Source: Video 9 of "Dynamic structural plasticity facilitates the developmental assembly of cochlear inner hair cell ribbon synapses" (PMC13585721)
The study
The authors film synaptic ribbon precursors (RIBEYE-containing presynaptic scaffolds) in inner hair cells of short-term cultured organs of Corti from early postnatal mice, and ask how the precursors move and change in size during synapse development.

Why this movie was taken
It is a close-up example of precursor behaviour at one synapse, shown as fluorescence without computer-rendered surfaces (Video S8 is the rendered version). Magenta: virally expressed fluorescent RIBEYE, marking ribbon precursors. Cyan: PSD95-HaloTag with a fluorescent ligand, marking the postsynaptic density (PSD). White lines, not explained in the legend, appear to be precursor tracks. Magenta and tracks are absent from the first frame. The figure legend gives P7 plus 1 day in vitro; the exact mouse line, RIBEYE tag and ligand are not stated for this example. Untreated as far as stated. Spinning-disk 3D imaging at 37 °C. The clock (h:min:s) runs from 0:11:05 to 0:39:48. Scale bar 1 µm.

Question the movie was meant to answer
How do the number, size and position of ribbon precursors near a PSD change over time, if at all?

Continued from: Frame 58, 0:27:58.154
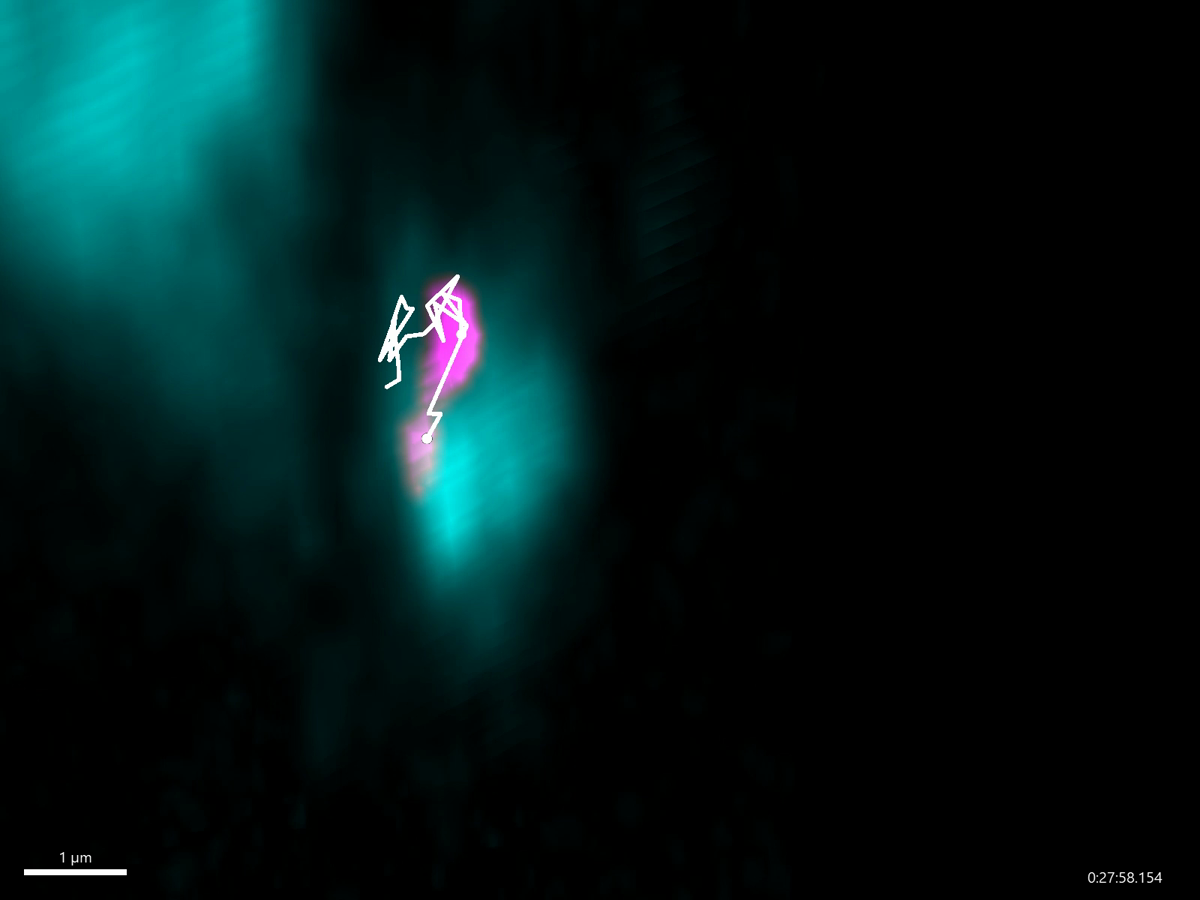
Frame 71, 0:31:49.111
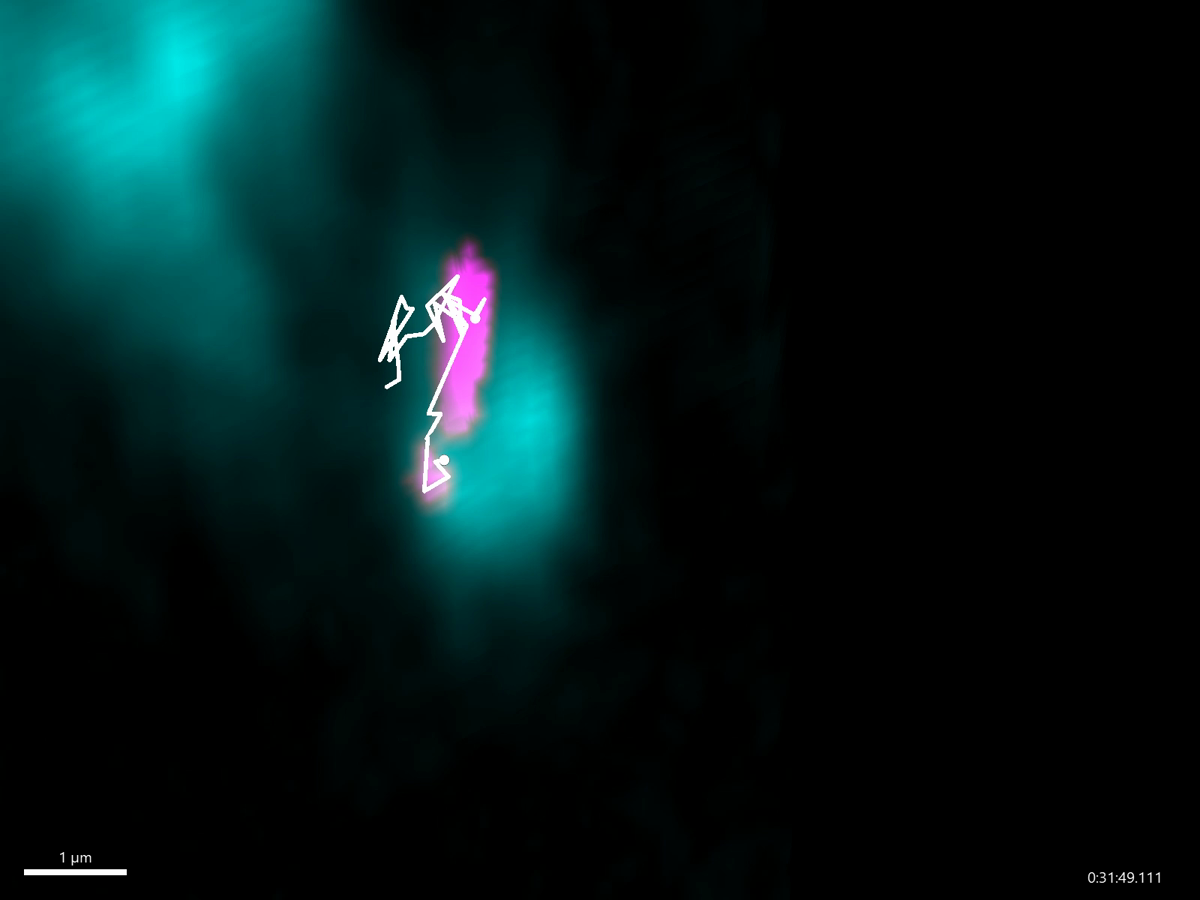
The two RIBEYE bodies draw apart and a clear gap opens between them, the point at which one displayed precursor becomes two. At 28:33 the displayed outline is continuous and about 3 µm long, but this is not a rejoining: the tracked centres are already about 1.35 µm apart, up from 1.1 µm, and in Video S8 the signal still dips between them and each body keeps its own outline. By 29:27 the gap is clear and the centres are about 1.75 µm apart. They remain there at 30:20, then draw back to about 1.4 µm by 31:49, where the bodies nearly touch again.

Separation over several volumes favours fission, or the parting of two precursors that had been loosely attached. The study presents this synapse as its example of fission at the active zone. A stable precursor shown the same way in Video S7 stays one body throughout, so the display alone does not readily split a ribbon. A thin link below the display cutoff remains possible. The later approach argues against steady transport apart and fits two bodies tethered at the same contact.

The smaller piece reaches about 1.4 µm at 30:20, shrinks to a speck by 30:56 and partly recovers, while the larger lengthens by 31:49. Material exchange could contribute, but such fast changes more probably reflect tilt or blur. PSD95 remains one broad patch flanked by both precursors, so the presynaptic change has no visible postsynaptic counterpart.

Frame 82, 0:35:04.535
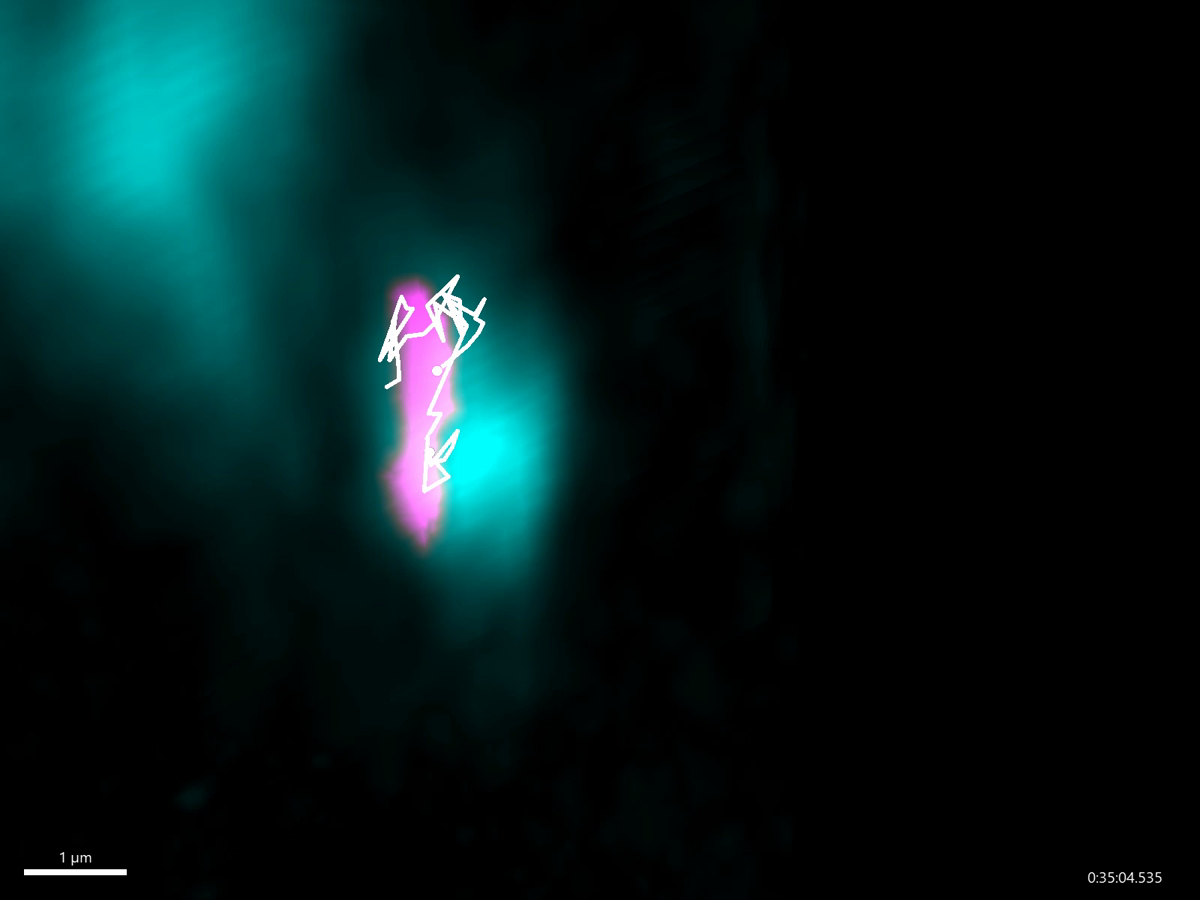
The two RIBEYE bodies come back into contact, without losing their separate identities. A gap still divides them at 32:42, but by 33:18 a thin, dim neck links them and their tracked centres have closed from about 1.4 to 1.0 µm. At 34:11 the smaller piece looks ragged and partly displaced from the PSD, with centres about 1.2 µm apart. By 35:04 one continuous body about 2.7 µm long lies along the PSD's flank.

This union is best read as close contact. It has a waist; in the less saturated Video S8 the RIBEYE signal there drops below both peaks, the outlines of two bodies still abut, and two centres are tracked about 0.8 µm apart. Fusion would need lasting union. In the study's fusion example (Video S5), two precursors likewise touch and part several times before merging for good, so renewed contact after a split neither undoes it nor amounts to fusion. Two precursors tethered at one contact fit this best; a single pliable scaffold with a sometimes invisible link remains possible.

The smaller end is suddenly larger and brighter, too fast to read as growth, so tilt or blur probably contributes. PSD95 shifts the same way by a few tenths of a micrometre, so drift accounts for some sideways movement, but not the narrowing gap. It remains one patch.

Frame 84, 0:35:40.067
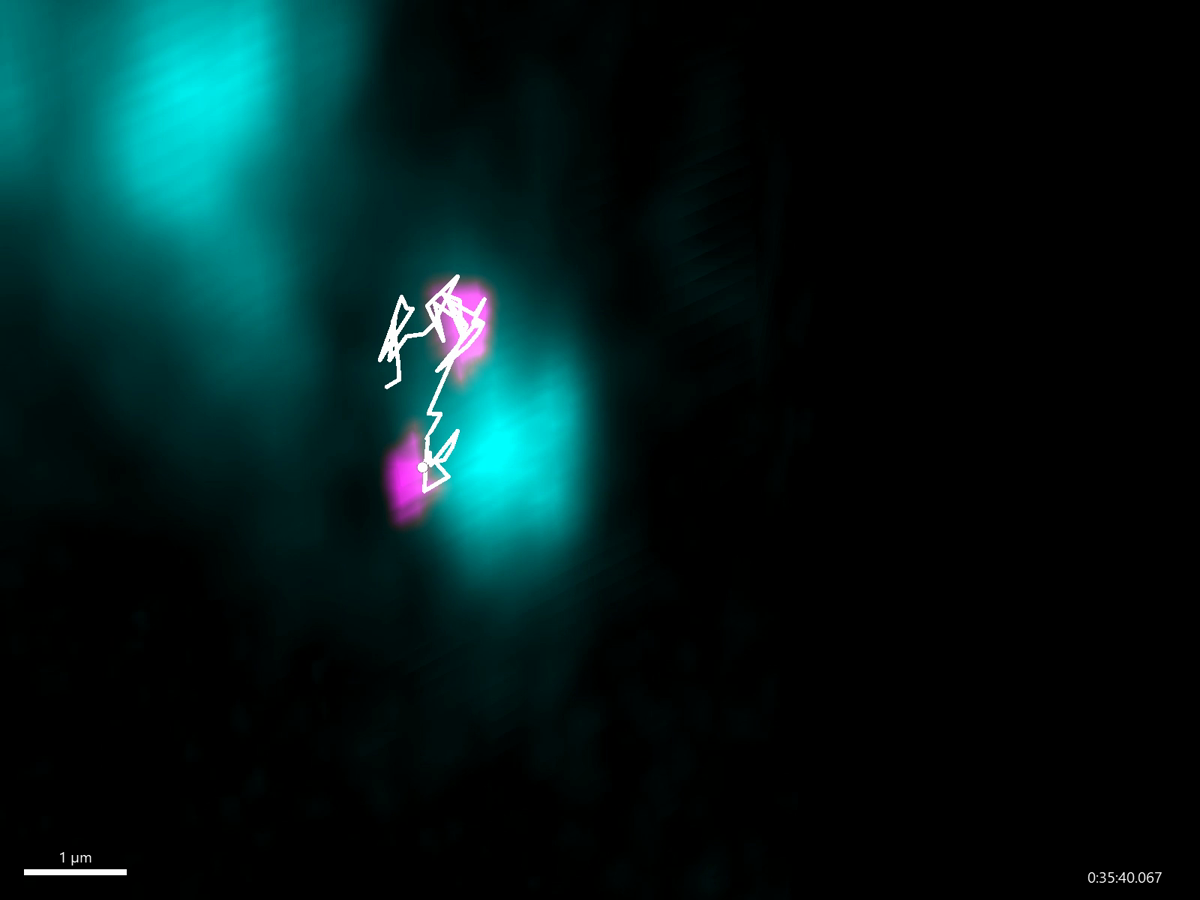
The two RIBEYE bodies part again, so their union at 35:04 was a brief contact rather than fusion. It was seen in a single image volume, and the parting took no more than the roughly 47 s to the next one. A clear gap of about 0.5 µm now lies between two compact bodies, each about 1 µm long, with their middles roughly 1.6 µm apart.

The bodies also move differently. The one beyond the PSD's end shifts sideways by about 0.3 µm along with PSD95 and the neighbouring labelled mass, so drift probably supplies much of that sideways step. The one on the flank does not follow and therefore falls slightly away from the PSD. Shared drift cannot explain that difference, which favours two precursors with separate, loose attachments, although a link below the display cutoff remains possible.

About half as much RIBEYE is displayed as at 35:04, and the middle stretch is gone. Such rapid loss probably reflects tilt or blur rather than disassembly. PSD95 looks broader but still forms one patch.

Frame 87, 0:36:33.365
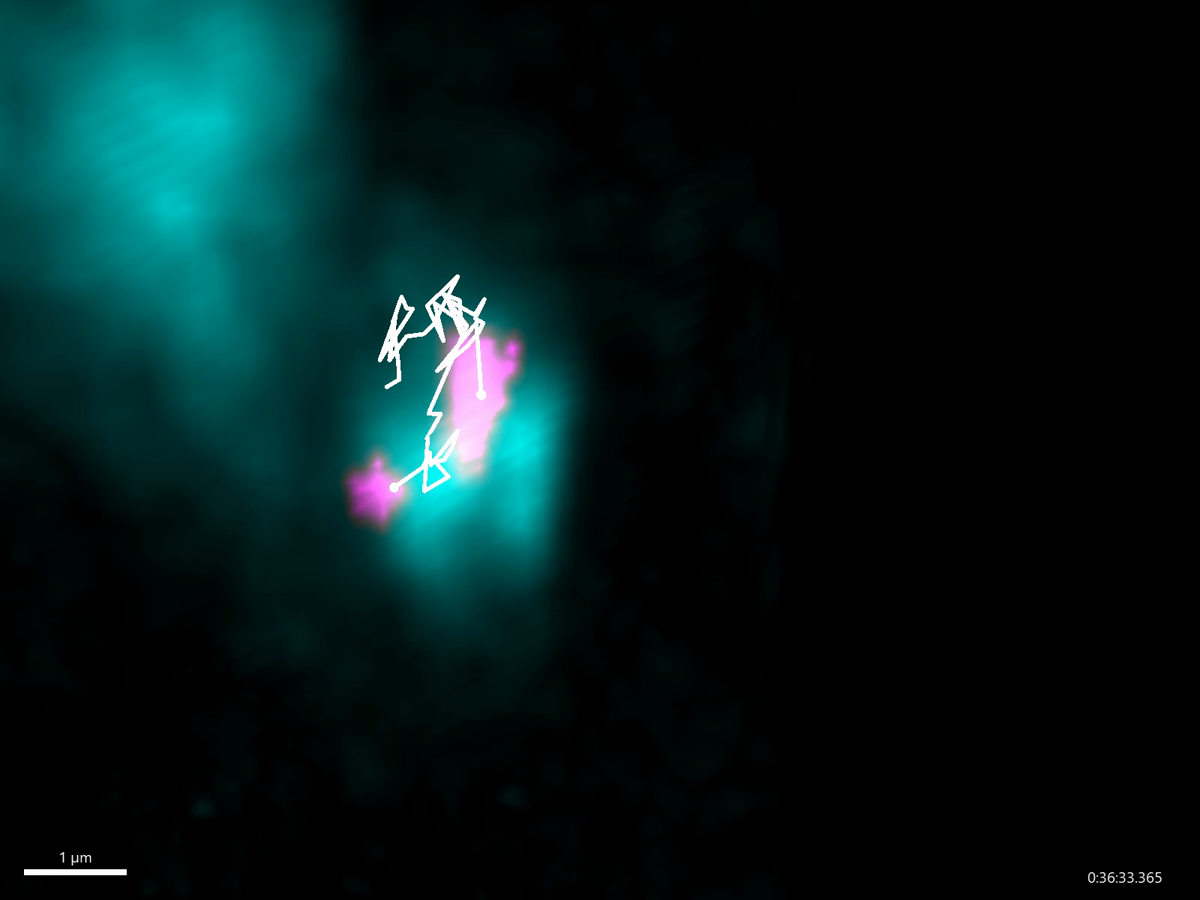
The RIBEYE precursor that lay beyond the PSD's end moves back over PSD95, while its partner on the flank shifts about 0.35 µm farther outward. The first travels roughly 0.7 µm along the contact between successive volumes about 47 s apart, an average of about 15 nm/s. That lies between the mean speeds reported for microtubule-linked (about 5.5 nm/s) and unlinked (about 100 nm/s) precursors (PMC11042220), so speed does not reveal the mechanism. PSD95 and the neighbouring labelled mass shift about 0.3 µm toward the smaller precursor's side, so drift may carry nearly all of its step but cannot explain the larger one's advance. The larger precursor has thus moved relative to both its partner and the PSD, which strengthens the case for two separate, loose attachments.

Their middles are now about 1.3 µm apart, yet a gap of over half a micrometre remains: this is approach without fusion. The advancing body lengthens from about 1 to 1.5 µm as the other shrinks to about 0.6 µm. RIBEYE exchange could do this, but no bridge is displayed, and tilt or blur is likelier. PSD95 dims and looks two-lobed again, also consistent with blur, so the overlap alone does not prove docking.

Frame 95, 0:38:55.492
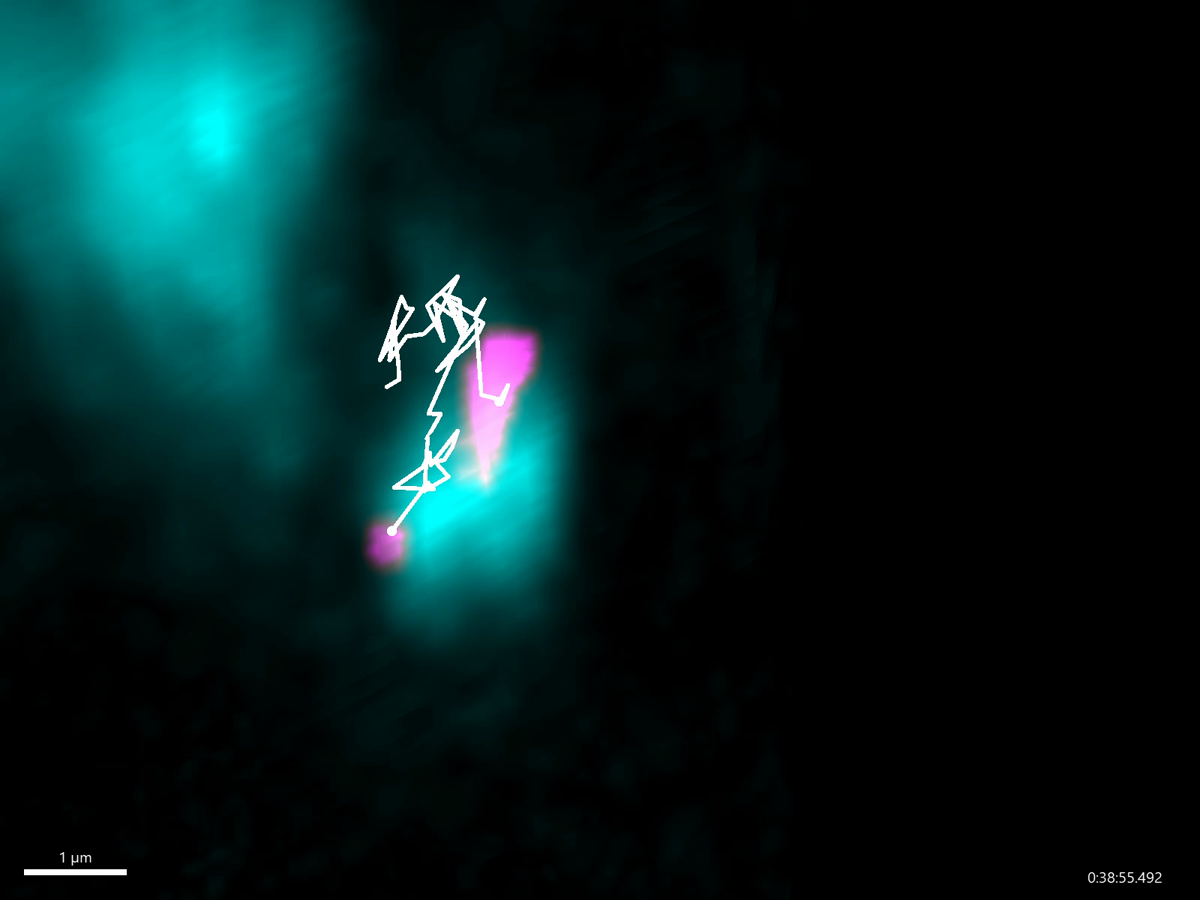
The two RIBEYE precursors remain separate, now with a contrast between them: the larger holds its place over the PSD while the smaller keeps wandering around the PSD's edge. The larger body's tracked centre stays within about 0.3 µm, which suggests a firmer hold at the active zone, though overlap in projection still does not prove docking. The smaller first moves inward onto the PSD's flank, bringing the centres to about 1.1 µm apart at 37:26. Between the last two distinct views it steps 0.5 to 0.6 µm away, leaving them about 1.65 µm apart. The larger precursor moves much less, so shared drift cannot explain the separation, and separate attachments remain likelier.

No bridge is displayed, so neither approach became fusion. The smaller body fluctuates in size and ends near 0.4 µm, while the larger becomes wedge-shaped, tapering over PSD95. RIBEYE exchange is possible, but tilt or focus is likelier, especially since the neighbouring labelled mass flares and fades too. PSD95 alternates between two-lobed and broad, without lasting reorganization.

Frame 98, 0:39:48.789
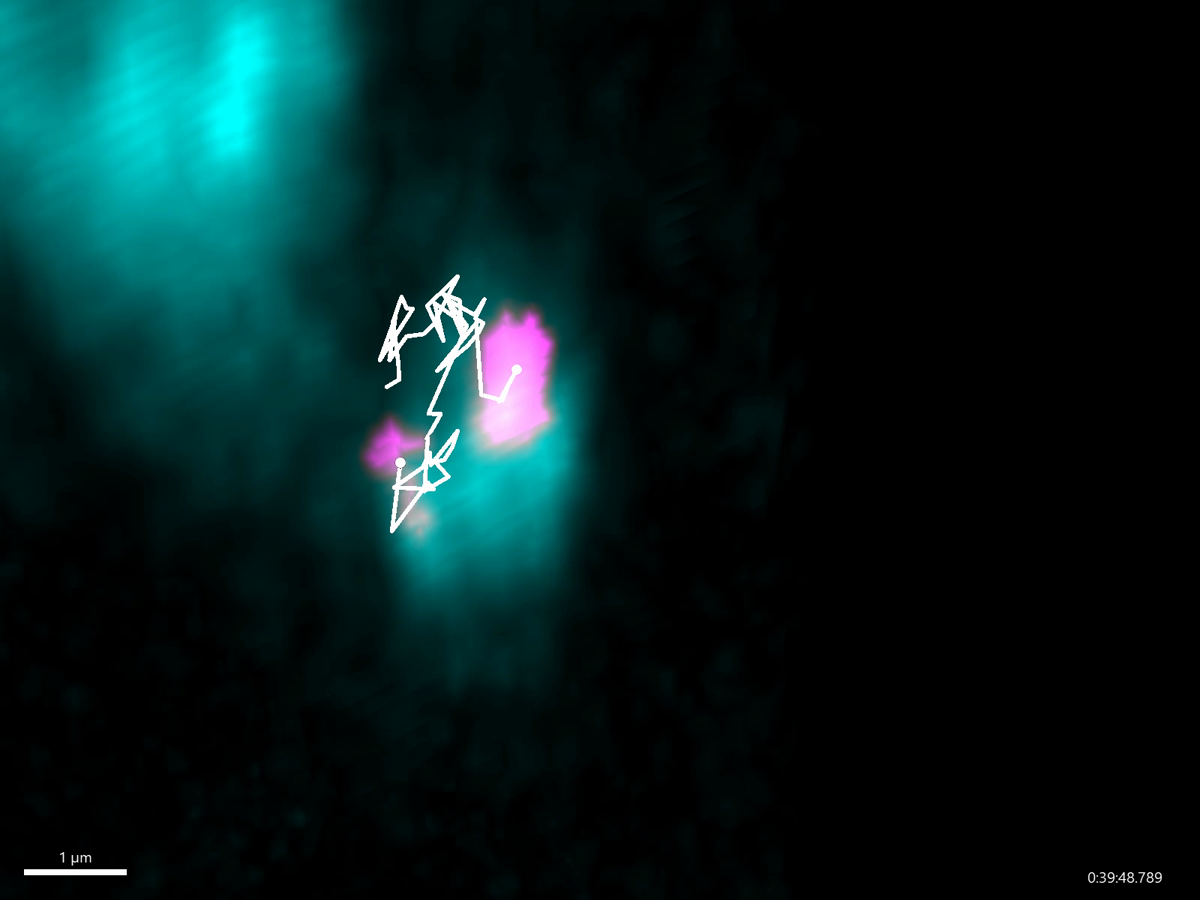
The smaller RIBEYE precursor swings back along the PSD's edge, so its outward step was not a departure. Its tracked centre moves about 0.7 µm between successive volumes about 47 s apart. The larger precursor shifts about 0.35 µm in a broadly similar direction, and PSD95 about 0.25 µm, so drift could explain most of the larger step but not the smaller one, which still moves about half a micrometre relative to the PSD. The centres end about 1.45 µm apart with no displayed bridge.

A faint RIBEYE speck now lies on the PSD's flank. The smaller body's tracked centre is displaced toward it, so it may be a dim part of that precursor rather than a third one. The larger broadens from a wedge into a block, too fast for growth and more consistent with tilt or blur.

Over the movie, one apparent body became two that met once or twice more but have stayed separately tracked for over 13 minutes beside a persisting PSD. That fits fission into two loosely tethered precursors, as the study labels it, although two precursors unresolved at the start cannot be ruled out. No lasting fusion occurs.

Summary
An inner hair cell builds each ribbon synapse by gathering RIBEYE-based precursors at its active zone, opposite a PSD95 scaffold in the afferent bouton. Several small precursors usually give way to one large ribbon, but by balanced fusion and fission rather than one-way growth (PMC11042220).

Here the PSD is already present at 11:05, before RIBEYE is displayed. From about 11:23 to 25:36, one apparent RIBEYE body stays beside it, sliding, tilting and reversing over roughly a micrometre. The body stretches and its track branches at 26:12, a waist thins by 27:58, the centres draw apart by 28:33 and a clear gap opens at 29:27. The two bodies touch again from 33:18 to 35:04 but keep a waist, then part by 35:40. By 36:33 the larger lies over PSD95, while the smaller wanders along the PSD's edge until 39:48.

Confined, reversing motion fits loose tethers, perhaps tugged by microtubules, better than steady transport. Tissue drift supplies part of many steps, and all of some. PSD95 persists without lasting reorganization.

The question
The movie answers this partly. Position: the precursors move repeatedly yet remain near the PSD, as 19:05, 35:40 and 39:48 show. The larger shifts from beyond the PSD's end to overlap it in projection.

Number: one displayed body becomes two between 26:12 and 29:27, and two are tracked to the end. The study presents this as fission. The stepwise thinning, the later independent movement, and a precursor in Video S7 that never splits under the same display all support that reading. Two precursors unresolved from the start remain possible, and only tracked RIBEYE appears to be shown, so the total count is unknown.

Size is least certain. Displayed length ranges from about 0.4 to 3 µm, and total displayed RIBEYE changes up to twofold between volumes about 47 s apart, too quickly for growth. The smaller body holds very roughly a fifth of the displayed RIBEYE, with no lasting trend. Tilt, depth blur and the display cutoff are likely contributors, and no lasting consolidation appears.

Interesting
1. The RIBEYE bodies touch after splitting without merging, most clearly between 35:04 and 35:40. In Video S5, two precursors also touch and part before merging for the rest of that movie. Contact may therefore be common and lasting fusion need a further step. Earlier work could not tell whether apparent fusions are intermixing or reversible tethering, for example through shared vesicles (PMC11042220). Confidence is moderate for reversible contact and low for the mechanism. Photoconverting one body would reveal exchange; super-resolution imaging could find a bridge.

2. After 36:33 the larger precursor stays over the PSD while the smaller roams its edge. Size or active-zone attachment might decide which precursor is retained. Confidence is low, from one pair over three minutes. Longer imaging of many pairs with a Bassoon or CaV1.3 label would test this, as would reducing Bassoon.

3. A RIBEYE tail at 21:10 and 23:49 precedes the waist at 27:05. It could mark a pliable scaffold under tension or an unresolved second precursor. Nocodazole already lowers the rate of fissions in these cells (PMC11042220), so microtubule pulling is plausible, but nothing here reports microtubules. Confidence is low to moderate. Faster, higher-resolution volumes with microtubules labelled could show whether a pull precedes the waist; correlative electron microscopy could count the bodies.

